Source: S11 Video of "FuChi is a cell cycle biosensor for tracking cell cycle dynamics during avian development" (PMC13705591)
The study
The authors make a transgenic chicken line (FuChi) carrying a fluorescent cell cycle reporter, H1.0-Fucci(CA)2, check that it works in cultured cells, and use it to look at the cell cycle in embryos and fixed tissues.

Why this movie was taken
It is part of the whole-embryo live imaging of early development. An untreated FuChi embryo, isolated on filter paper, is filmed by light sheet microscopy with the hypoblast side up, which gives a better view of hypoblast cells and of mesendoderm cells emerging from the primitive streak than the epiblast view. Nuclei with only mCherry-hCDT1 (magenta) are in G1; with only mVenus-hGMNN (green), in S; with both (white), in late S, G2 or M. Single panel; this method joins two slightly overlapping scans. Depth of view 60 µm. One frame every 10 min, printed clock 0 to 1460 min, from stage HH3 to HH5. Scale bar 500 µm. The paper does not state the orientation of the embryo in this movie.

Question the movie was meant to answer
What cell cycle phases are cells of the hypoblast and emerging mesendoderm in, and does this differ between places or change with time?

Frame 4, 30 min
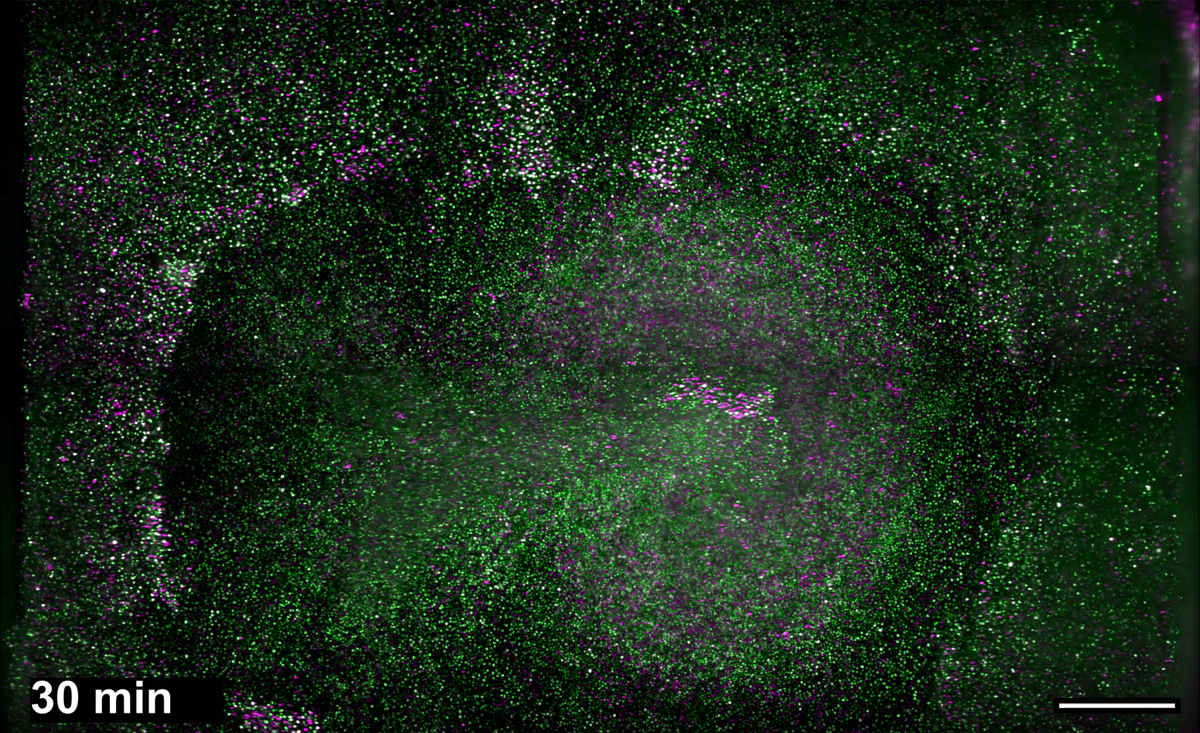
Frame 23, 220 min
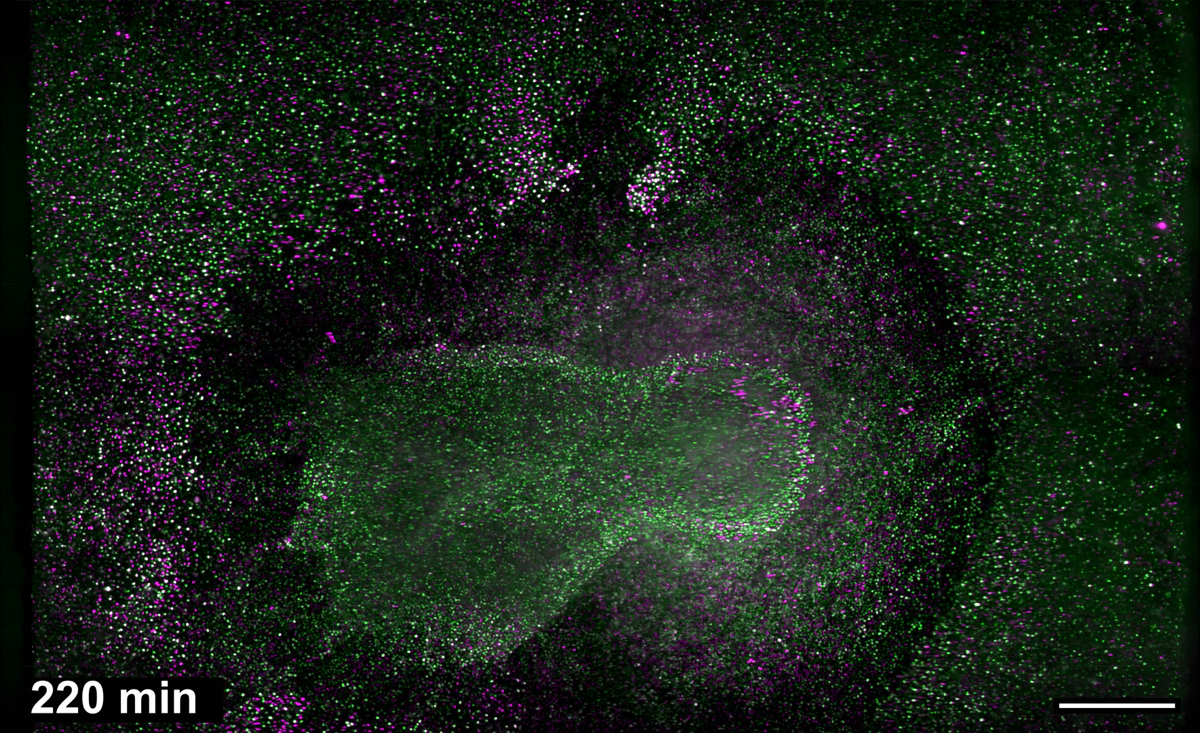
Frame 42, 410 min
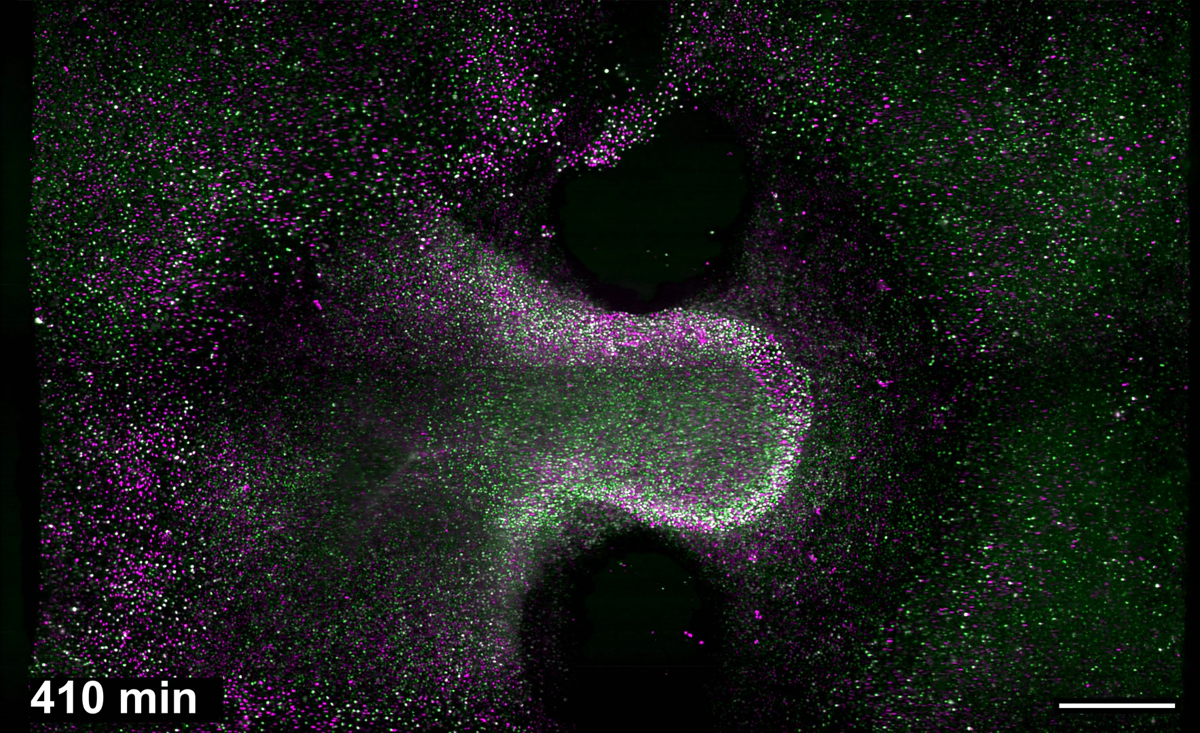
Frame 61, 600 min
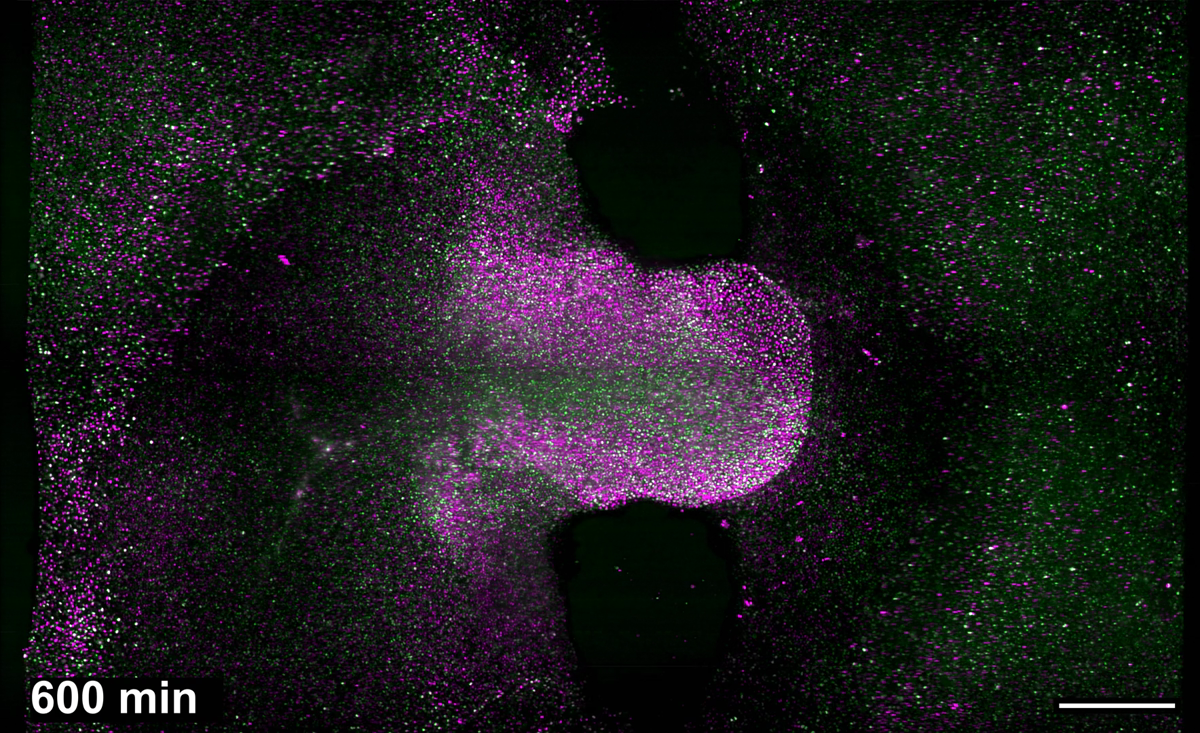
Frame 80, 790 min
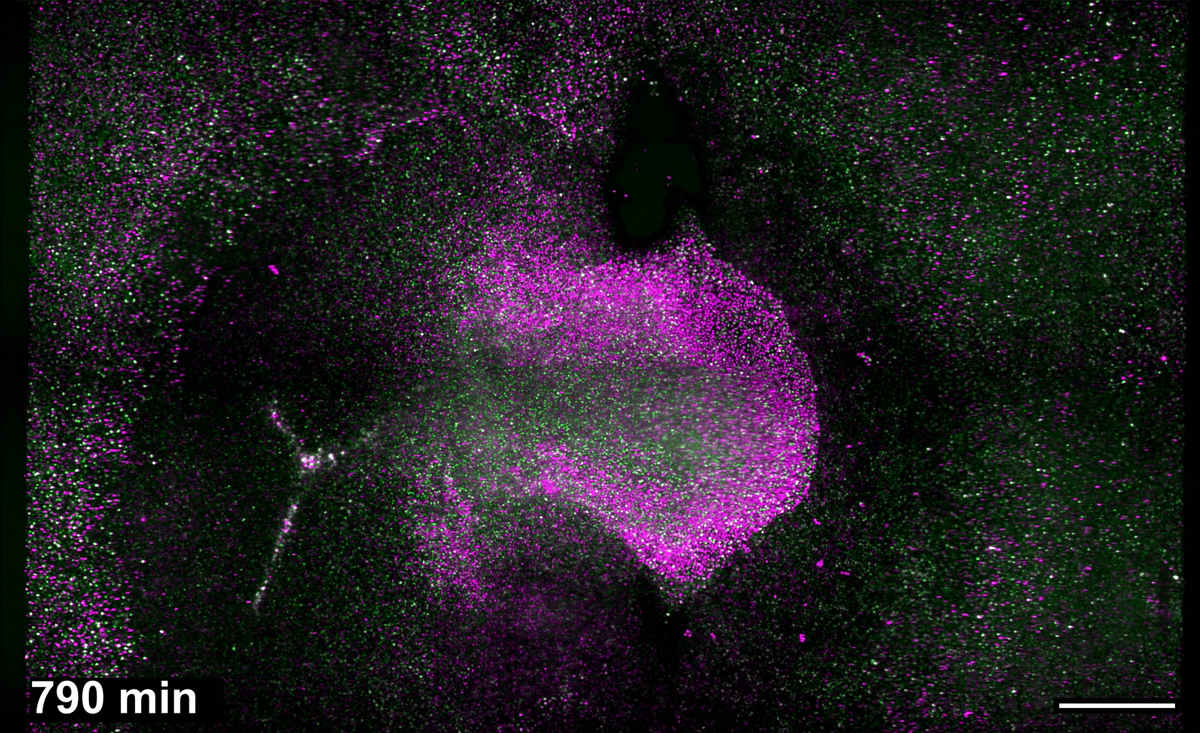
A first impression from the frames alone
Margin cells pass through the cycle as a loosely synchronised cohort: S-rich, then late S/G2/M, then G1. Seen: the margin is mVenus-rich with some double-positive nuclei as it sharpens. It becomes a mostly double-positive rim by about frames 30-46, and mCherry-only nuclei then take over from about frame 48, at the rim first and later inward. Known: unsynchronised cells would keep a steady phase mixture, and double-positive means late S, G2 or M. Inference: ingressed mesendoderm or endoderm may wait in G2 as it inserts, then divide and enter a long G1 nearly together, linking insertion or fate to cell cycle exit. My notes treated the rim and the G1 belt as separate episodes. Read in sequence they suggest one population ageing through the cycle, although successive cell layers replacing one another could look the same.

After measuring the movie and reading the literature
Front-edge cells shift from S to G1
In one chick embryo, the cell mixture at the edge of the newly formed inner tissue shifts from mostly DNA-copying cells, through more cells near division, to mostly G1 cells, an order the source paper already reports; whether single cells move together is untested.

The decisive test of a cohort, following single margin cells through division, cannot be run on this projected movie, and the nearest substitute gave no support: nuclei linked between frames show no net double-to-mCherry flow (47 against 47 in frames 25-37, and similarly later). As mitosis erases both signals, that null does not refute it either.

What is seen is a change in the cell mixture at the margin of the newly ingressed inner tissue, in 1 of 1 embryo. In the outer 60 µm, green-only nuclei fall from 57% at frame 17 to 34% at frame 41, doubles rise from 18% to 39%, and mCherry-only nuclei reach about half by frames 59-71 and 73% by frame 95. The double peak and later mCherry rise hold in 3 of 3 sectors and 10 of 10 settings. Chance overlap explains only 3-9% doubles. G1 reaches half at the rim first, and deeper bands near frames 77 and 89. 'Mostly double-positive' is an overstatement under most cuts (25-61%). Once global fading of green is corrected, the green decline to frame 73 is small (42% to 37%), although the other two trends remain.

Specificity is partial. In 0 of 3 extraembryonic areas do doubles rise with the rim's, but tissue just outside shares the first half, and two extraembryonic areas also become up to 60% mCherry-only before falling back.

Rim patches moved with local motion change from 40% double and 23% mCherry-only to 17% and 47% between frames 36 and 71, shifting inward about 8 pixels. This favours ageing in place. Against it, tissue tracked back from the later rim lies outside the earlier margin, depth exchange is hidden by projection, and the flow's round-trip error was not obtained. Green-only nuclei remain about a third of the patches at every time sampled, so synchrony is weak at most; a long G1 entered by cells of mixed phase fits equally well. A G2 pause, insertion, fate and cycle exit are untested.

The order itself is in the source paper, which cites this video and Fig 7E, with three repeats: mesendoderm leaves the streak in S, passes through G2/M and enters G1 while migrating, most clearly in prechordal plate and anterior mesoderm. S6 was viewed; Fig 7 could not be opened, and supplement s020 was not opened. S7 shows a similar late G1 crescent but not the earlier stage. What remains new is a rim time course with rim-first spread in one embryo: a refinement.

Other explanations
1) Layer or cell replacement, in depth or laterally (about 0.3 as main cause). For: 60 µm projection; back-tracked tissue leaves the margin; mCherry-only cells already lie at the upper rim at f17. Against: forward patches change composition with little change in depth.
2) Embryo-wide partial synchrony shared by the rim (about 0.25 for the first half). For: green-to-double also occurs just outside, and mCherry-only also rises in the top and left areas; the paper reports partial synchrony from the onset of development. Against: the extraembryonic areas lose doubles while the rim gains them, and neighbouring tissue ends double-rich (0.57 at f95).
3) Gain, bleaching or focus (below 0.1 as sole cause). For: green fades globally, and much of the green decline to f73 goes after normalisation. Against: double peak and mCherry rise remain.
4) False white from overlap (below 0.05). Against: chance doubles 0.03-0.09.
5) A long or arrested G1 entered by cells of mixed phase: fits the data as well as weak synchrony and cannot be separated from it here.

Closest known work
PMC13705591 (source, opened): nearest; same movie, same tissue and same S, G2/M, G1 order. Left as new: rim counts over time and the rim-first spread of G1, in one embryo.
PMC4256085 (passages opened): zebrafish Fucci; new notochord cells are G1 and then enter S stochastically. Different species, stage and transition.
PMC13192143 (passages opened): chick organizer review; prechordal mesendoderm emerges at HH4+, G2/M genes enriched in resident node cells; no rim sequence in passages read.
PMC11087055 (passages opened): widespread mitosis in chick gastrula, aphidicolin effects; no phase map of ingressed cells in passages read.
PMC10171865 (abstract only, not opened): asynchronous ingression at the mouse streak.

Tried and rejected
First margin tracer failed at early and late frames; counts discarded, replaced by a path tracer. First Lagrangian script gave no output, rewritten without the round-trip check. Link flux as a test of double-to-G1 conversion: no net direction, cannot decide. S7 as a second case of the white rim: deep layer blurred. S4 and S5 do not show the early rim.

